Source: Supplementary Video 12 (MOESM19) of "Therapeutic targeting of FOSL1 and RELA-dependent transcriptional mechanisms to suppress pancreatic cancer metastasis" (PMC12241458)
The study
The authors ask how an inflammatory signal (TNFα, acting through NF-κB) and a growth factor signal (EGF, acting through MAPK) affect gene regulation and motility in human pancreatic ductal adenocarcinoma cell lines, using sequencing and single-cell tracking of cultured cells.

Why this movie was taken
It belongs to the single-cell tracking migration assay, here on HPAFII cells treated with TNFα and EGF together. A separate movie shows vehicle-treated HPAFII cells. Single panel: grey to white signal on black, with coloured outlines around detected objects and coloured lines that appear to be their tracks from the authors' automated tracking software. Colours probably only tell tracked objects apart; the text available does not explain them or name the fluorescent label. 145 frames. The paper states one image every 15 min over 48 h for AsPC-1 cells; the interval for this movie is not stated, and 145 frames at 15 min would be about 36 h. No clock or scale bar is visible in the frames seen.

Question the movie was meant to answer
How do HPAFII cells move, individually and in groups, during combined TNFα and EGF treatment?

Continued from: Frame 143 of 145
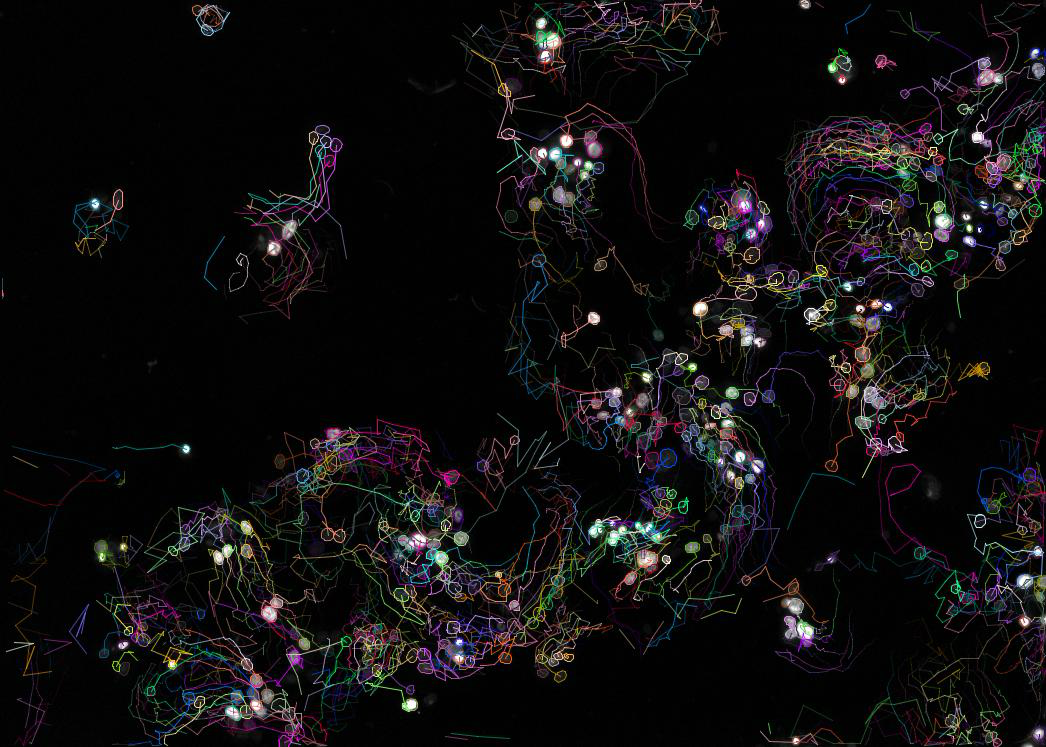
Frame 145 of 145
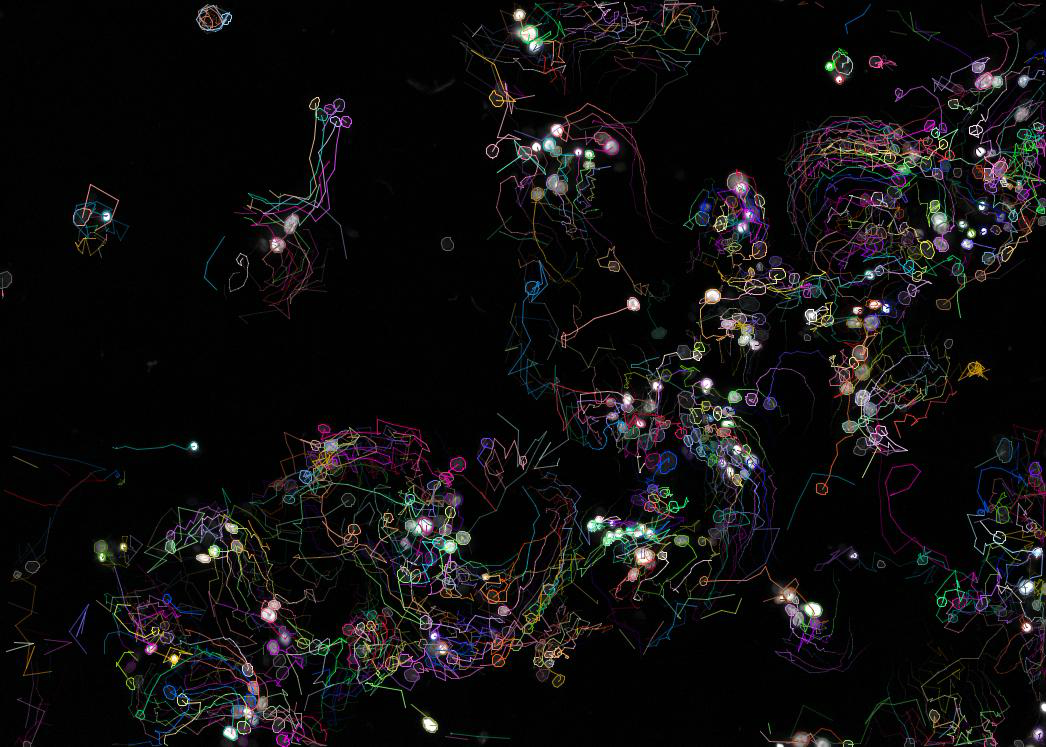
The escaping file from the small cluster keeps going. Its six or so cells advance together, clustering more side by side near the front, while the two bright nuclei I thought were following scarcely move. The file has probably loosened its link to these cells while keeping its own junctions. In the small isolated cluster beyond it, one nucleus sweeps over the top as its bright partner shifts the opposite way, as in two cells turning around each other.

Single cells still move too: a bright one crosses the open space below the upper lobe in steady steps toward the neighbouring cells. The cap's bright nuclei shift outward together.

Overall, under TNFα plus EGF these HPAFII cells mostly migrate as connected files, streams and turning colonies that repeatedly tear and fuse, with a minority moving alone. Junctions are probably flexible rather than lost. Vehicle-treated HPAFII colonies in the companion movie also stream, fuse and tear, but travel and spread less, so the treatment may amplify an existing collective behaviour. Assigning this to NF-κB, MAPK or their combination needs the single treatments.

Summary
HPAFII cells probably move by actin-based crawling, while retained junctions transmit pull and direction between neighbours. EGF–MAPK and TNFα–NF-κB may tune both, but this movie reports neither pathway. The signal is probably nuclear, so junctions and protrusions are inferred. Times assume 15 min per frame, which is not stated for this movie.

Cells began in compact islands and spread and fused by frame 19 (about 4.5 h). One colony travelled as a body by frame 30 (7 h), then tore in two by frame 50 (12 h). The largest island fused with its neighbours and flowed as a circulating sheet from frames 58 to 72 (14–18 h), then drained toward its lower edge until about frame 92 (23 h). It tore from about frame 106 (26 h), and its upper cap departed by frame 123 (30.5 h). Returning cells partly closed the lower tear by frame 136 (34 h), when a neighbouring compact colony had been rotating since about frame 117. Cells then thinned as the cap and one corner colony moved out of view, and a file left the small cluster. Some nuclei became close pairs, probably dividing.

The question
The movie answers how the cells move partly. Groups dominate: cells travel as streams (frames 58, 92), files (frames 50, 145) and turning colonies (the upper lobe from about frame 92; the compact colony at frames 117–136), often keeping their neighbours while changing direction. Groups repeatedly tear and fuse. A minority cross open space alone (frames 65, 136, 145), although drift or detachment could explain some; the lone cell at frame 72 soon disappeared. Motility is uneven: one tiny cluster stays nearly in place throughout.

Without a scale, speed can be given only in nuclear diameters. After about frame 36, a typical tracked nucleus ends about one diameter away after eight frames, against about two-thirds in the vehicle-treated HPAFII movie. From similar starting numbers, the area near nuclei doubles here, from 19% to 41% of the field before falling to 34%, but rises only from 21% to 27% in vehicle. Vehicle colonies also stream, fuse and tear, so the combined treatment may increase the extent of collective movement more than its kind. This compares one field each, and crowding and entering cells affect it. It cannot show whether TNFα, EGF or both are responsible; single-treatment HPAFII movies are needed.

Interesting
1. An almost still small cluster stretched out and travelled toward the islands (frames 85–106), rocked back and forth (frames 117–137), then released a file of about six cells (frames 140–145). I am confident of the travel and the escape; the cluster showed no steady rotation, so a shared heading after its last reversal may be what let a leader break out. Other colonies did rotate; freely expanding T84 epithelial colonies also rotate without confinement (PMC9943890). Growing clusters on micropatterned islands, removing the boundary, and perturbing E-cadherin or Rac would test what triggers escape.

2. Connected groups tore and rejoined (frames 50, 65, 106–136). Junctions may yield under opposing traction and then reform, allowing spread without lasting loss of epithelial character. The tearing and rejoining are clear; the mechanism is a guess, and a vehicle colony tore too. Live E-cadherin imaging with traction microscopy would test it.

3. Very bright nuclei are commonest at the start (about a third), fall to under a tenth by mid-movie and rise only slightly late, with a similar early fall in vehicle, so they are not a late effect of treatment. Some are mitotic, but one pair that split near frame 94 stayed bright and close to the end, and one late clump broke into small bright objects, as dying cells might. My confidence in any one identity is low, and focus or labelling could contribute. A caspase reporter and a cell-cycle reporter, compared across treatments, would separate these.

